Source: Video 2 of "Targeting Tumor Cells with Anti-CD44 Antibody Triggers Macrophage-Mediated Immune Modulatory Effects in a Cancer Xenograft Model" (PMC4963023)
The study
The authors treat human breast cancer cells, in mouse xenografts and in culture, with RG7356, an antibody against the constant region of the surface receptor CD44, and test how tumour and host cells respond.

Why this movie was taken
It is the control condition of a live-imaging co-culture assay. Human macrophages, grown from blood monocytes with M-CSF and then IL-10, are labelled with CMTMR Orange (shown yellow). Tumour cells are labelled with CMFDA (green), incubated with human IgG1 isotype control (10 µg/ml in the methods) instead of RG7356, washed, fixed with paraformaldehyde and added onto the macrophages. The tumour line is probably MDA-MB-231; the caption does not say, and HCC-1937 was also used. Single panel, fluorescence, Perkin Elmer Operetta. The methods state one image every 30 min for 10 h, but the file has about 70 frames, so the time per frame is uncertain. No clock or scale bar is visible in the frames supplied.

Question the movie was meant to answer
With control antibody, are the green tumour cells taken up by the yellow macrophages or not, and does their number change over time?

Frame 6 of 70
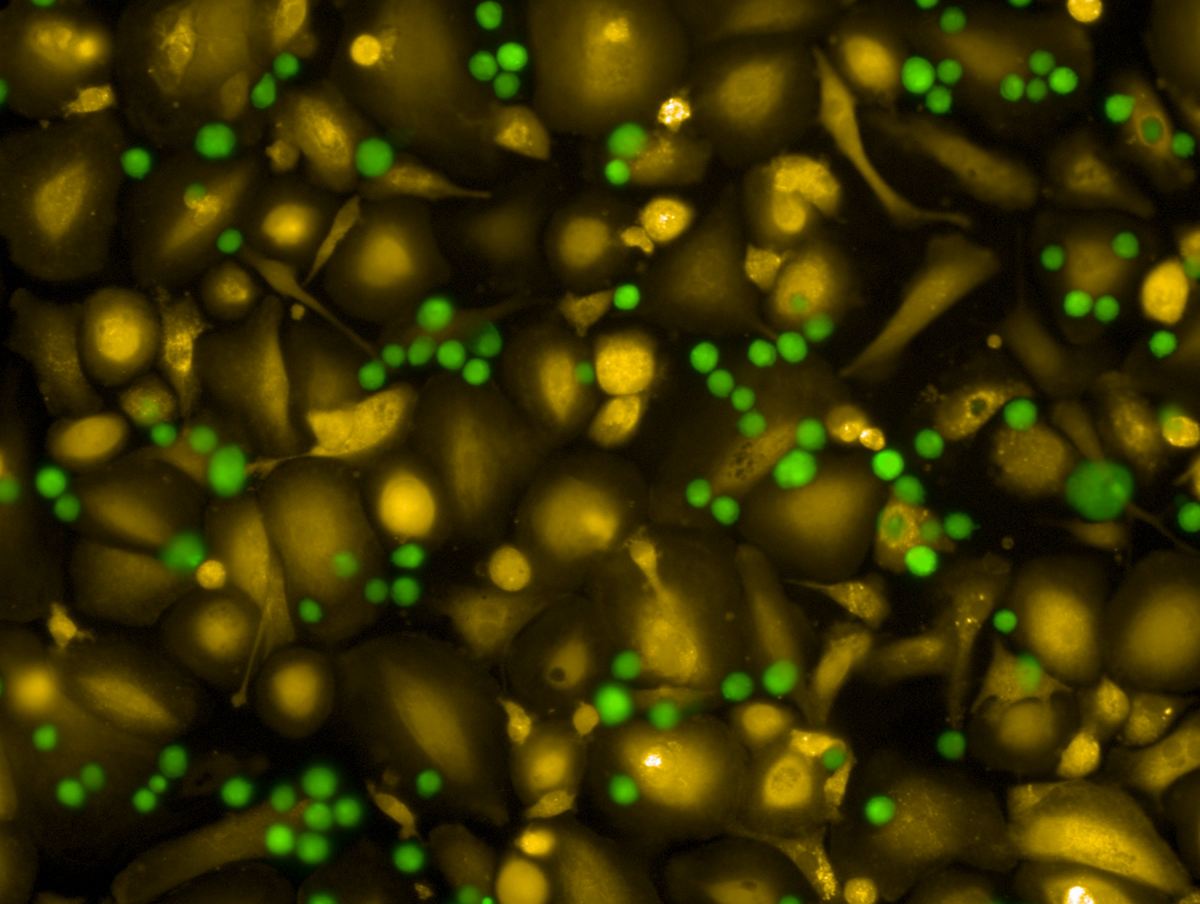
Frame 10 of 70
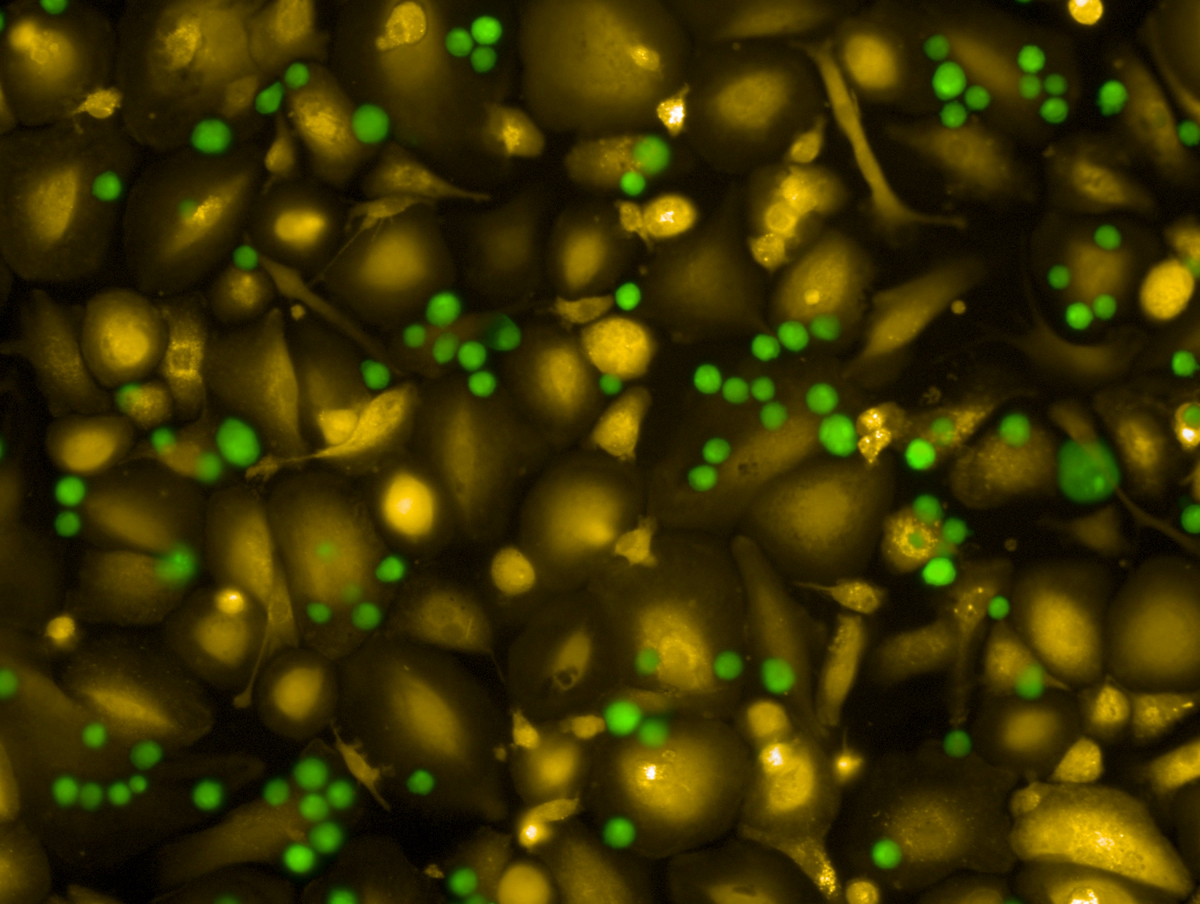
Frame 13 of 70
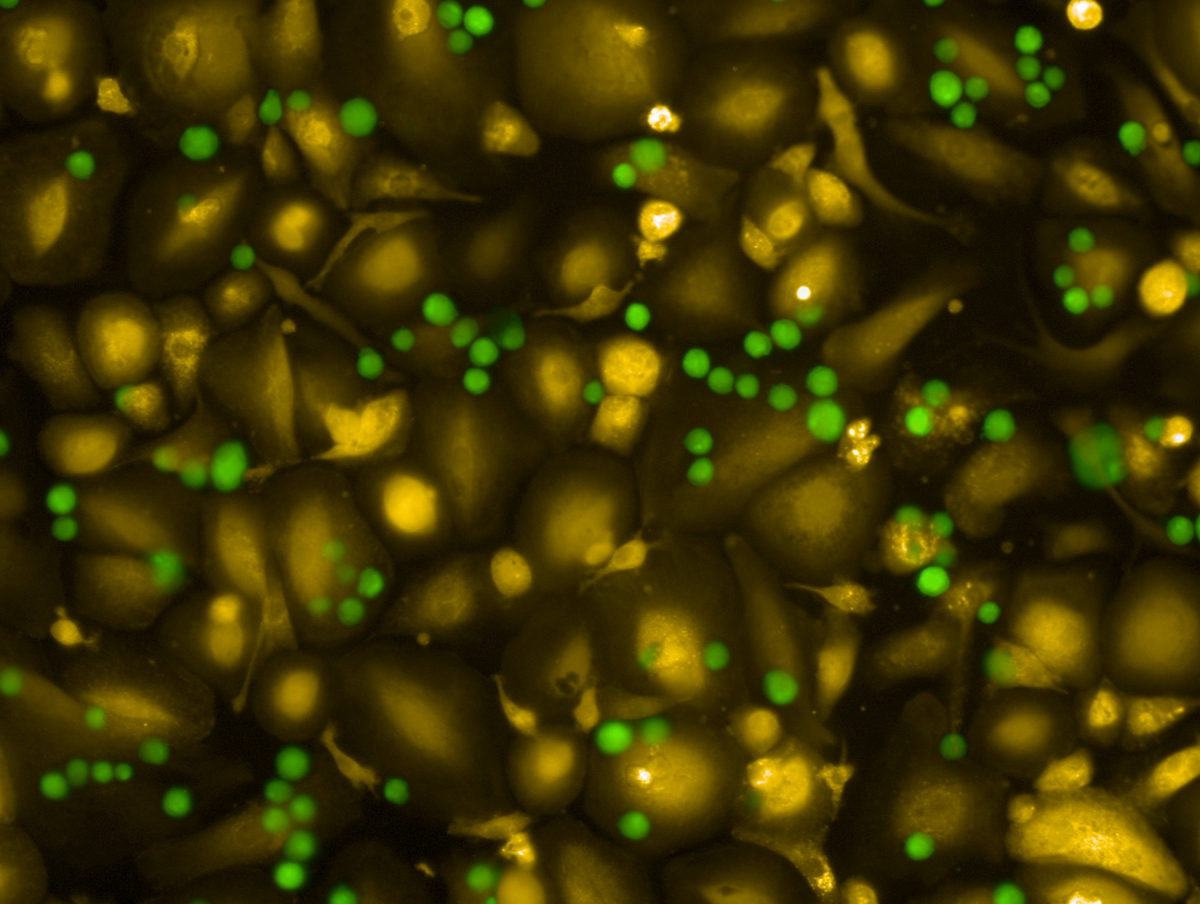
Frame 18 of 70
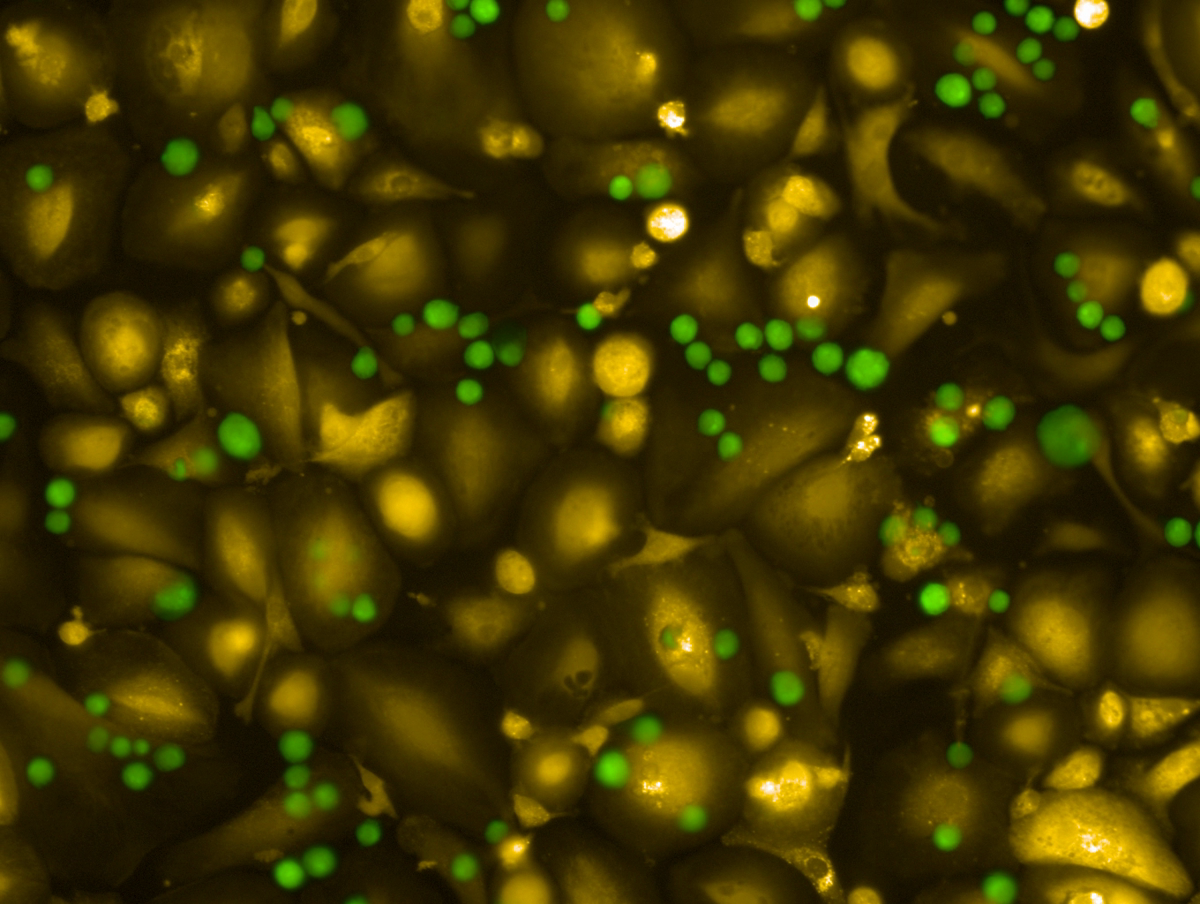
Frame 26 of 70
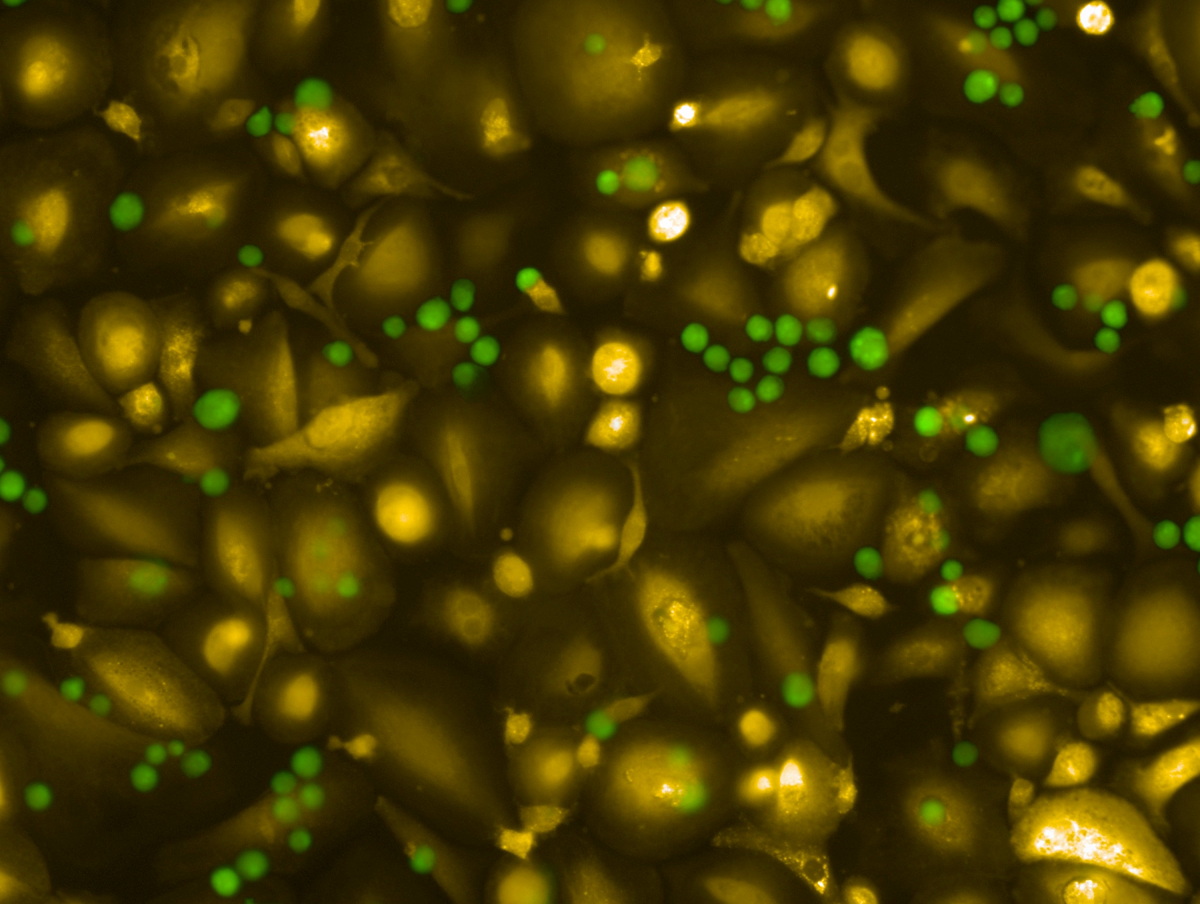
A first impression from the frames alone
One macrophage processes its second meal far more slowly, and by a different course, than its first. Frames: the first tumour cell loses CMFDA within about three frames and leaves an intense CMTMR spot. The second is a sharp dim disc at 56, then dwindles gradually. A faint remnant is still present at 70, with no second bright spot. The first residue is still in the cell. Inference: the first meal may have used up lysosomes, proton pumps or membrane, so the second phagosome matures poorly. This within-cell comparison removes some of the variation between macrophages, although target size and dye content still differ.

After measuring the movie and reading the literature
A macrophage's second meal fades slower than its first
In one human macrophage (1 of 1 followed in this movie), the green dye of the first swallowed tumour cell vanished in three frames while a second one was still faintly green 15 frames on; whether eating the first meal caused this is untested, and slow clearance also happens on first or simultaneous meals.

The cause proposed, that a first meal uses up digestive capacity, is untested here: it needs many ordered meals and a lysosome marker, and only one clean ordered pair was found. The difference itself is real in that one cell.

A rounded macrophage in the isotype-control movie takes two tumour cells about 45 frames apart. The first is a sharp green disc displacing yellow cytoplasm at frames 6-8. Its green is gone at frame 9, and by frames 10-12 concentrated yellow dye fills the place. The second, tracked from the free chain, enters at frames 50-54, makes an equally sharp disc at 55-56, and is still faintly green at frame 70 with no second bright spot. Against uneaten cells in the same frames its green falls from 0.94 to about 0.15-0.2, mostly by frame 58, with a rebound at 59 and a sharper rim at 67-69. Focus therefore shapes part of the fading.

Trivial causes look insufficient. The dark hole is as deep as in the first meal, while targets under or over another macrophage are blurred and later move out. Target sizes are similar. A neighbouring spindle macrophage still clears a target abruptly at frames 53-54 and forms a yellow ball.

Counts cut both ways. In the control movie, of six first observed meals that I curated, four were fast, one took about 12 frames and one, a much larger target, lasted 15 or more; no fast second meal was found. That leaves an order effect possible. In the RG7356 movie, targets taken up together by one macrophage range from dimming within a few frames to green at the end. In another, a later-arriving target turns yellow at frames 17-19 while the first-eaten and two others are still green at frame 20. Slow targets without a previous seen meal also occur. These cells were selected, and the antibody differs. Meals before frame 1 are unknown throughout.

The paper counts total green cells and does not analyse digestion or meal order in what I examined. The nearest opened paper finds corpse uptake not always synchronised with acidification in fly macrophages; another finds that previous feeding limits later antibody-driven uptake, not digestion.

Verdict: a true difference in one cell, most simply ordinary phagosome-to-phagosome variation (inference, about 0.6). The frame interval is uncertain, so durations are in frames.

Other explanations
1. First meal used up lysosomes, pumps or membrane (reader's inference), about 0.15. For: residue persists; second slower; all 4 fast S2 events were first observed meals. Against: about 45 frames separate the meals; S1 cell of checks shows the reverse (overlapping meals); slow clearance without a previous seen meal. No lysosome or pH marker.
2. Target differences (fixation, dye load, IgG, receptor), about 0.1 alone. Size nearly matched. Free intensity 0.84 of the 99th-percentile reference for target 1, about 1.1 of the free-cell median for target 2: different references, so dye load is not well compared.
3. Macrophage condition changed late, about 0.07: not separable from meal order in one cell; the neighbouring cell was still fast.
4. Focus, bleaching or display rescaling as full cause, about 0.05. Background rises (median red 39 to 82) and green falls, but same-frame normalisation and the spindle event argue against. Focus does shape the dwindling.
5. Second target under or over the cell, 0.03. Against: sharp dark hole (0.65, against 0.60 for meal 1), central, stays to f70; targets under or over another macrophage are blurred and later move out. No z-stack, so not proved.

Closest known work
Nearest: PMC7612538 (opened, passages; corpse clearance in Drosophila macrophages). Same: internalised corpses acidify and degrade after a lag, uptake is not always synchronised with degradation, and successive corpses are taken before earlier ones acidify. Different: efferocytosis with a pH reporter; high burden eventually led to more acidification, opposite to exhaustion. Left as new: only a single human-macrophage pair of ordered meals with different dye courses.
PMC13111440 (opened, passages): earlier feeding limits later antibody-dependent uptake (cites >90% loss on rechallenge, with Fc receptor loss). Different: uptake, not degradation speed of a second target.
PMC7946854 (opened, keyword passages): phagosome-lysosome fusion review; no meal-order passage found.
PMC4622648 (abstract opening only): sequential engulfment of tumour cells under daratumumab.
Phagosome individuality and lysosome regeneration are recalled from memory; my searches did not retrieve those papers.

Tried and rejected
Automatic tracking and abrupt-loss detection recovered known positives (meal 1, spindle cell, track 19), but many calls were focus losses, free cells beside a macrophage or identity swaps, so no population durations or survival curve are given; the counts quoted were curated by eye. Other possible repeat eaters in S2 were unusable: second meal too late, earlier contents unknown, a dark hole that may be the nucleus, or targets swapped. Under-the-cell position and global late slowdown were tested and judged unlikely. Not run: blind scoring, lysosome content, matched dye load, z-position.

